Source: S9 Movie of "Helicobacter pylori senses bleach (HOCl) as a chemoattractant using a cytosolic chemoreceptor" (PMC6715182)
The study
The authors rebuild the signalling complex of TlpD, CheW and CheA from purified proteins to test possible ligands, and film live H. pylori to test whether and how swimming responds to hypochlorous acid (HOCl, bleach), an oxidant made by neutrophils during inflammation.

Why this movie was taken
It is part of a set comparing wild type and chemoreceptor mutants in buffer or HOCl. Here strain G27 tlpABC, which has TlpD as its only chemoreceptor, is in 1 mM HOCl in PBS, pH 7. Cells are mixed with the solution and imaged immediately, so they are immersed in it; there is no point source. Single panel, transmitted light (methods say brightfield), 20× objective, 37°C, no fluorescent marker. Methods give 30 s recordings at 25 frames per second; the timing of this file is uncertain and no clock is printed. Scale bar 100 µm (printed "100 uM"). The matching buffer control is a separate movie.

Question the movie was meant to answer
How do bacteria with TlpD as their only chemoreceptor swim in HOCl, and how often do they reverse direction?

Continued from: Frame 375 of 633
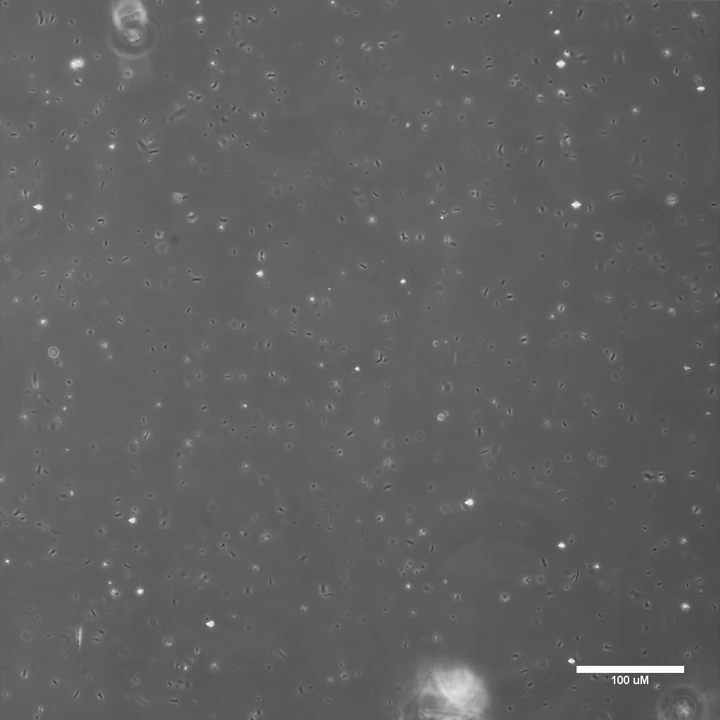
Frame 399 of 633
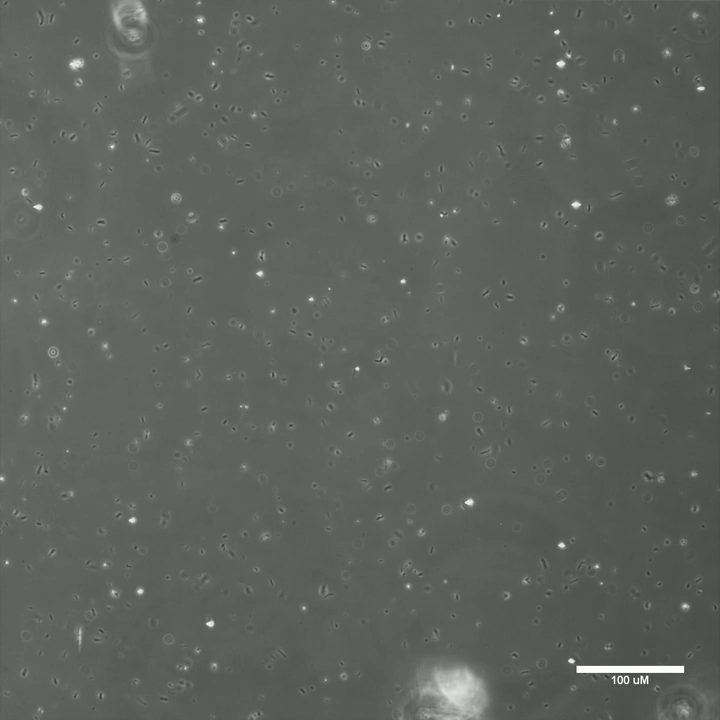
Fast one-way swimming continues in HOCl during this roughly 1 s, about 16 s into the recording at 25 frames per second. In the upper-left region, a dark rod emerges from beside the ring-shaped cell that has just stopped and speeds away, covering almost 50 µm at about 50 µm/s with its long axis along its path. It had approached the ring from the other side on nearly the same course, so it is probably a swimmer passing in another focal plane, not a cell detaching. A second rod farther down runs about 40 µm at a similar rate. I see no clear reversal.

The ring-shaped cell stays exactly where it halted, which supports attachment rather than a brief pause.

Many faint rings and rods to the right sharpen together midway, almost certainly another encoding refresh rather than cells arriving or responding to HOCl. A straighter-looking curved cell and a longer-looking rod there are therefore weak evidence of shape change. A compact bright spot that emerges nearby only after the refresh is more likely real, perhaps a cell tilting end-on or entering focus.

Most resident cells hold their places, with no obvious collective change.

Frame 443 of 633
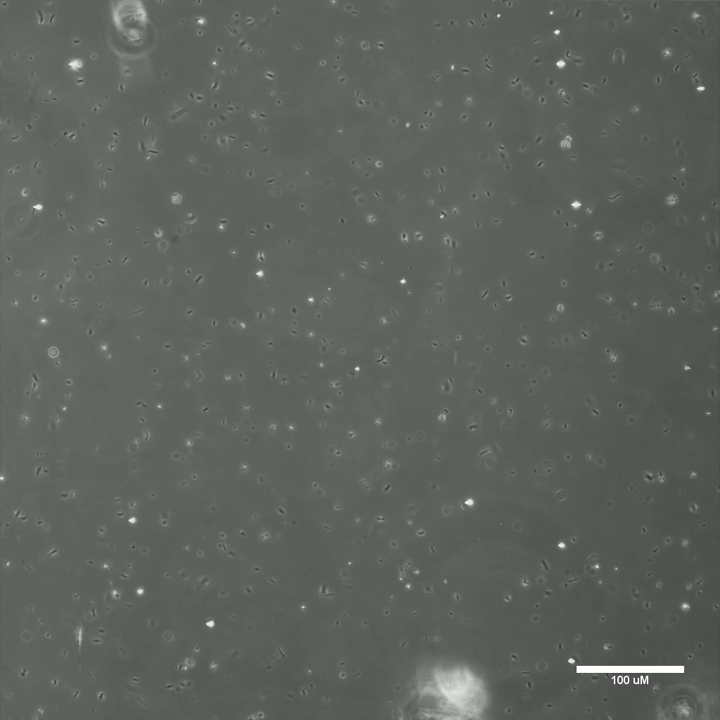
A TlpD-only cell sustains one of the clearest in-focus runs, about 16-18 s into the recording at 25 frames per second. To the right of centre, below a persistent bright body, a dark rod advances at every sample, covering roughly 28 µm at about 16 µm/s while nearby rods hold their places. Its pace is nearly even, so its flagella are delivering steady thrust in HOCl. Its path bends gently without doubling back. *H. pylori* swimming close to glass follows curved paths even in one swimming mode (PMC7834020), so the bend need not involve switching.

Two other cells do reverse early in this interval. Near the top, a rod halts near frame 403, then runs back over its own path. Toward the lower left, a rod stops near frame 409 and backs along its axis. Both keep their body in line while the direction flips, as polar motors switching rotation would produce. CheY-P is thus still made in some cells; whether it is made less often than without HOCl depends on the buffer count.

Several faint rings near the right edge also disappear. They may be swimmers leaving focus, but poor encoding could hide them, so they are not evidence of lost or dying cells.

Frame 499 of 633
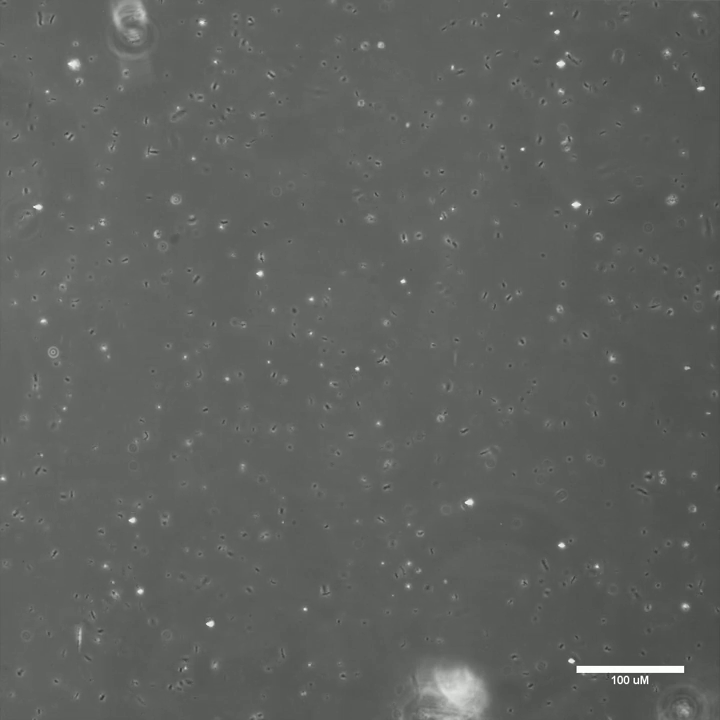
The TlpD-only cells keep swimming in HOCl, about 18-20 s into the recording at 25 frames per second. One rod near the lower edge runs about 80 µm in 1.6 s, near 50 µm/s, on a smooth path. To the right of centre, the cell followed in my last note continues another 38 µm at about 18 µm/s, still without turning back. Only one probable reversal appears: a blurred cell in the upper middle stops near frame 467 and drifts back, but its loss of focus leaves this uncertain. The longer runs fit infrequent switching and so low CheY-P.

In the upper-left quarter, a dark rod appears beside a resident cell in one sample and is absent from those on either side. It was probably a swimmer passing within about 0.7 s.

Other changes stay local. A crescent-shaped, out-of-focus cell closes into a compact bright body for about a second, then reopens in place, as a tethered cell tilting would. Higher up, two rods lying together end nearly at right angles, which suggests a pair pivoting at a contact, though one member may have been replaced. Below them a new bright spot appears and persists, either an arriving cell that stopped or one tilting end-on. Pivoting and tilting need not involve working motors.

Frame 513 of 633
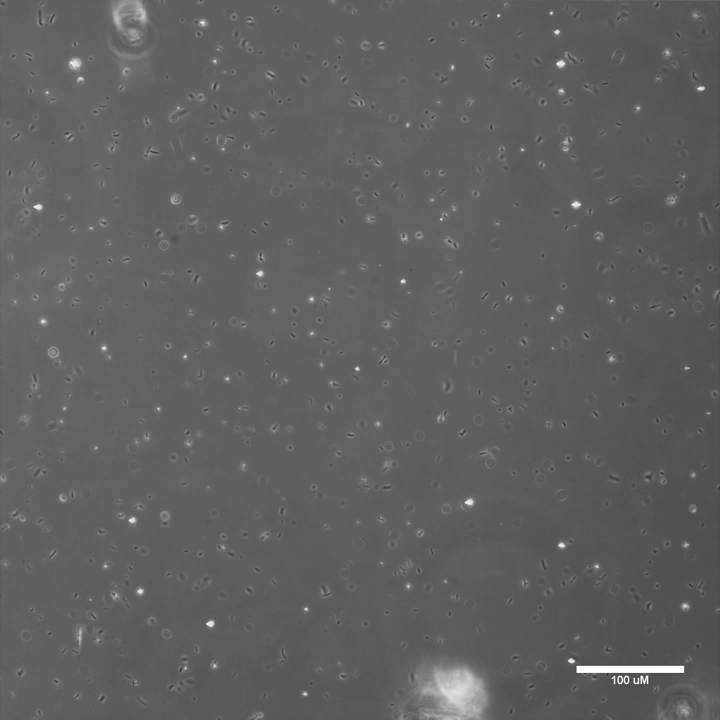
A fast TlpD-only swimmer and one reversal stand out in these 14 frames, about 0.6 s at 25 frames per second. Right of centre, an unusually long rod leaves its place near a small cluster and advances about 30 µm in even steps along its own axis. That is near 50 µm/s, so its flagella deliver strong thrust about 20 s into HOCl exposure. Its length suggests a cell close to division. Nearer the right edge, another rod swims up to a resident cell, stops near frame 509 and begins to back away with its body still in line, a switch that may or may not depend on the encounter.

Most resident rods and rings hold their places, while many faint cells sharpen together at the last frame, almost certainly from another encoding refresh. They are not swimmers arriving or cells responding to HOCl.

The crescent-shaped cell beside a fixed ring at upper left dims and opens to show a dark rod within its bright rim, without leaving its place. That supports my reading of it as an attached cell that tilts.

Half a second gives no reversal rate, so these events say only that motors still run, and still switch, in HOCl.

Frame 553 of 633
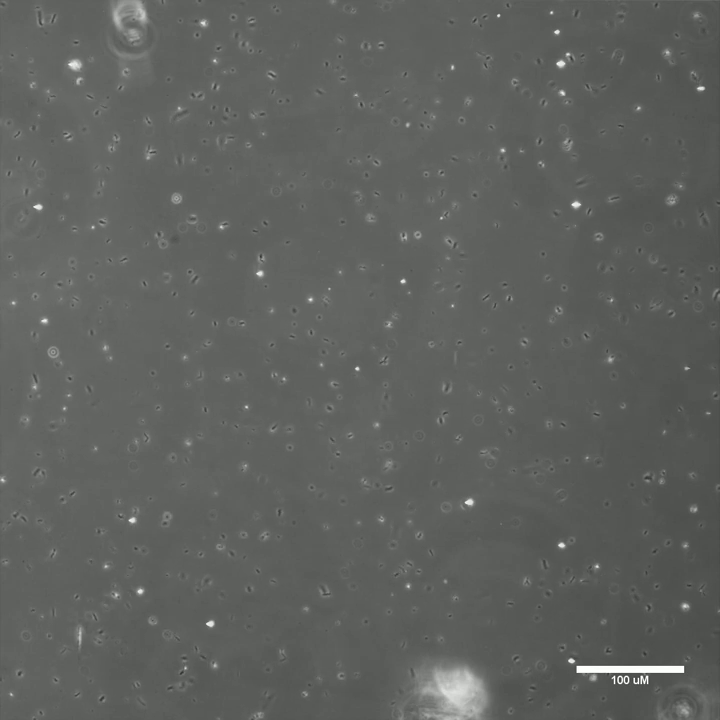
TlpD-only cells are still running and occasionally switching over these 40 frames, about 1.6 s ending near 22 s if recorded at 25 frames per second. Toward the right edge, the rod that had just turned back at a resident cell swims off about 47 µm at some 33 µm/s. The long rod keeps its heading for another 45 µm as it blurs out of focus. Near the top, a rod makes a brief backward step of a few micrometres and then goes forward again, a short switch that sparse sampling would miss. Below the persistent bright body, the cell followed earlier curves smoothly round to the opposite heading. A rounded path like this is a turn, not a reversal.

In the upper-left region, a pale cell touching a fixed ring closes into a compact bright spot within half a second, then opens into a dark rod with hardly any sideways shift, as a cell tilting through end-on would. Below it, another blurred cell brightens and dims in place.

The two rods I described earlier at nearly right angles are still together, and their arrangement looks different by the end, which favours pivoting at a contact over replacement of one member. Brownian motion or weak flagellar torque could drive this. Most resident cells hold their places.

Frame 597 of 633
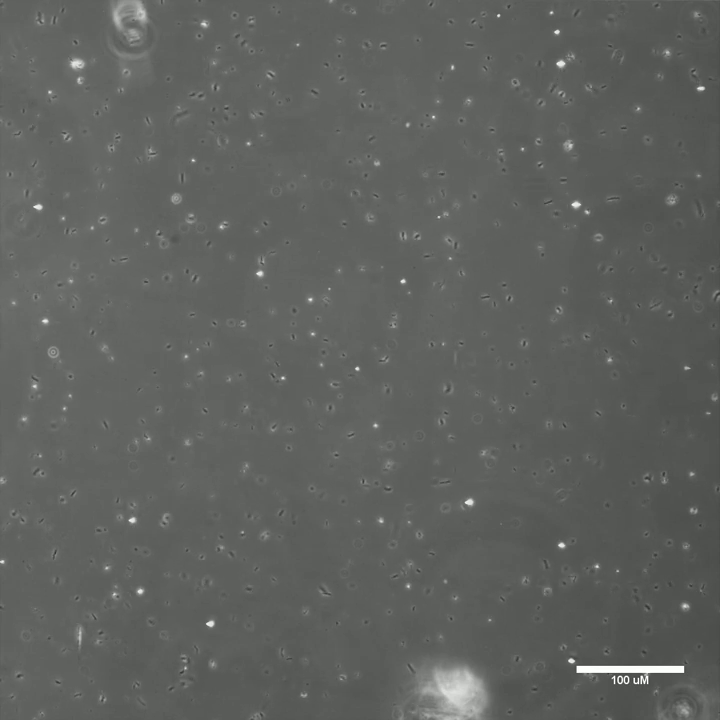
Many TlpD-only cells are still swimming in HOCl about 22-24 s into the recording, if it runs at 25 frames per second; more than thirty advance 10 µm or more in this interval. Right of centre, an out-of-focus rod just above a fixed bright body sharpens and moves past it, covering some 25-35 µm, or roughly 15-20 µm/s on average. Its long axis lies near its path and the neighbours stay put, as expected from flagellar thrust. It moves little sideways early and faster later, which could mean it first climbed or sank into focus or first paused. Elsewhere one small rod crosses more than 80 µm at about 50 µm/s, so the top speeds have not fallen.

One cell reverses. Near the top, a compact swimmer advances slowly to a fixed round body, stops near frame 591 and leaves on the line it came in by. Most others keep their direction, which fits low CheY-P without requiring its absence.

Near the right edge, a blurred elongated cell creeps about 10 µm one way, perhaps a slower swimmer. Beside the bright body, a resident rod becomes a compact spot in place, probably by tilting end-on.

Motility has not visibly collapsed, but TlpD's effect on CheA still needs reversal counts against buffer.

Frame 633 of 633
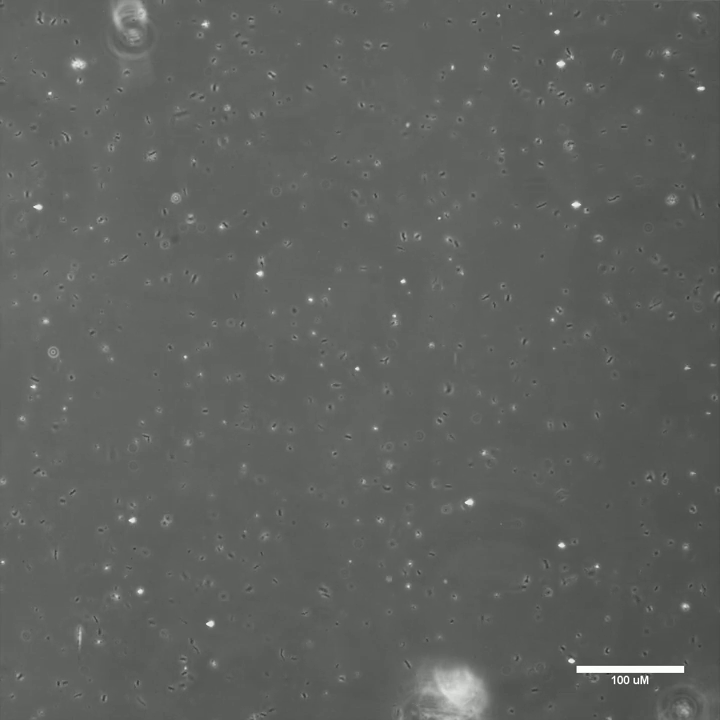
TlpD-only cells are still swimming at the end of the recording, about 25 s into HOCl exposure if filmed at 25 frames per second. Right of centre, below the fixed bright body, a blurred cell separates from a dark neighbour that stays put and moves diagonally away. It covers roughly 30 µm, about 20 µm/s. It is the cell that ran and then curved round in this area, so it has kept going for many seconds without a sharp reversal. Another swimmer covers some 60 µm at about 44 µm/s. Near the top, a small dark cell hovers and then appears to turn back, a probable reversal.

The long rod that had sharpened and moved past the bright body slows and comes to rest. Attachment or loss of thrust could explain this, and the movie ends too soon to tell.

Nearby, the compact spot beside the bright body becomes a dark rod again, and a cell higher up brightens and then darkens in place, supporting reversible tilting. The elongated cell near the right edge shifts only a few micrometres more, which weakens my suggestion that it was a slow swimmer.

Motility therefore persists without an obvious collapse, with long runs and only occasional reversals. That is compatible with TlpD lowering CheA activity and CheY-P, but it takes the buffer counts to show it.

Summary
*H. pylori* swims with a bundle of polar flagella. From other work, chemoreceptors acting through CheW set CheA activity, and CheY-P promotes reversal. Here TlpD is the only chemoreceptor, and the cells are immersed in HOCl, so its signalling should show as a changed reversal rate rather than directed migration.

A minority of swimmers, roughly one object in twenty, moved among stationary cells throughout. Times assume 25 frames per second. Swimming speed had a median near 19 µm/s, with about a quarter of tracks above 30 and the fastest near 50, and showed no steady decline to 25 s (frame 633). Still neighbours argue for flagellar thrust rather than flow. Many runs lasted 4-8 s without a reversal. One cell crossed nearly 100 µm (frames 1-129), slowed, turned back near frame 187, ran about 140 µm more and stopped near frame 370. Clear reversals did occur, for example near frames 35, 90, 109, 171, 237, 297, 325, 403 and 509. Many resident cells held their places, and some brightened, darkened or pivoted locally. Field-wide sharpening at frames 129, 257, 385 and 513 was video encoding, not a response.

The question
Largely answered. TlpD-only cells swim well in 1 mM HOCl, mostly in long straight or gently curved runs, and reverse occasionally. Counting turns in which a swimmer retraces its path gives about 0.06 per second of swimming (37 in some 630 cell-seconds; 95% range 0.04-0.08). The same count in the matching buffer movie gives 0.17 (0.13-0.22), so reversals are about threefold rarer in HOCl, at a similar median speed (19 against 18 µm/s). The count is near 0.015 in a cheA mutant in HOCl, which should not reverse by signalling, and in the tlpD mutant in buffer or HOCl alike. TlpD-only cells in HOCl therefore still reverse more than this floor.

This fits an attractant-like response in which HOCl lowers CheA activity and CheY-P through TlpD. Limits remain. It is one movie per condition, and automatic tracking loses cells that leave focus. Back steps under about half a second are missed, and unstimulated cells in other work switch about that fast, so the absolute rates are too low. The tlpD mutant already reverses so rarely that it cannot show a further fall, and so only weakly tests whether TlpD is required. Reversal rate can also drop at high CheY-P (PMC7834020), and rotation sense cannot be read here.

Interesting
1. Swimmers differ widely in speed, from about 8-10 µm/s (frames 129-253) to about 50 (frames 373-395, 487-541). Thrust, rotation sense, drag near glass, oxidative damage or hidden vertical motion could explain this. I am sure of the spread, unsure of its cause. Three-dimensional tracking in buffer and HOCl, alongside a membrane-potential dye, would test it.

2. Resident cells alternate between compact bright spots and dark rods in place (frames 235-255, 291-333, 597-633), probably tilting about a polar attachment. I am moderately confident, as focus and encoding interfere. Membrane-labelled cells on treated and untreated glass, with non-flagellated and paralysed-flagella mutants, would separate attachment, flagellar torque and Brownian motion.

3. A steady swimmer stopped within a few frames near frame 370 and stayed put as a ring for the remaining 10 s, so some stationary cells are probably recently attached swimmers rather than cells killed by oxidant. I am confident that it stopped, less so that it attached. Few cells swam in buffer too, about 7% of objects, which also argues against HOCl as the main cause of immobility. Counting arrivals and departures at each glass surface, with and without HOCl, would test this.

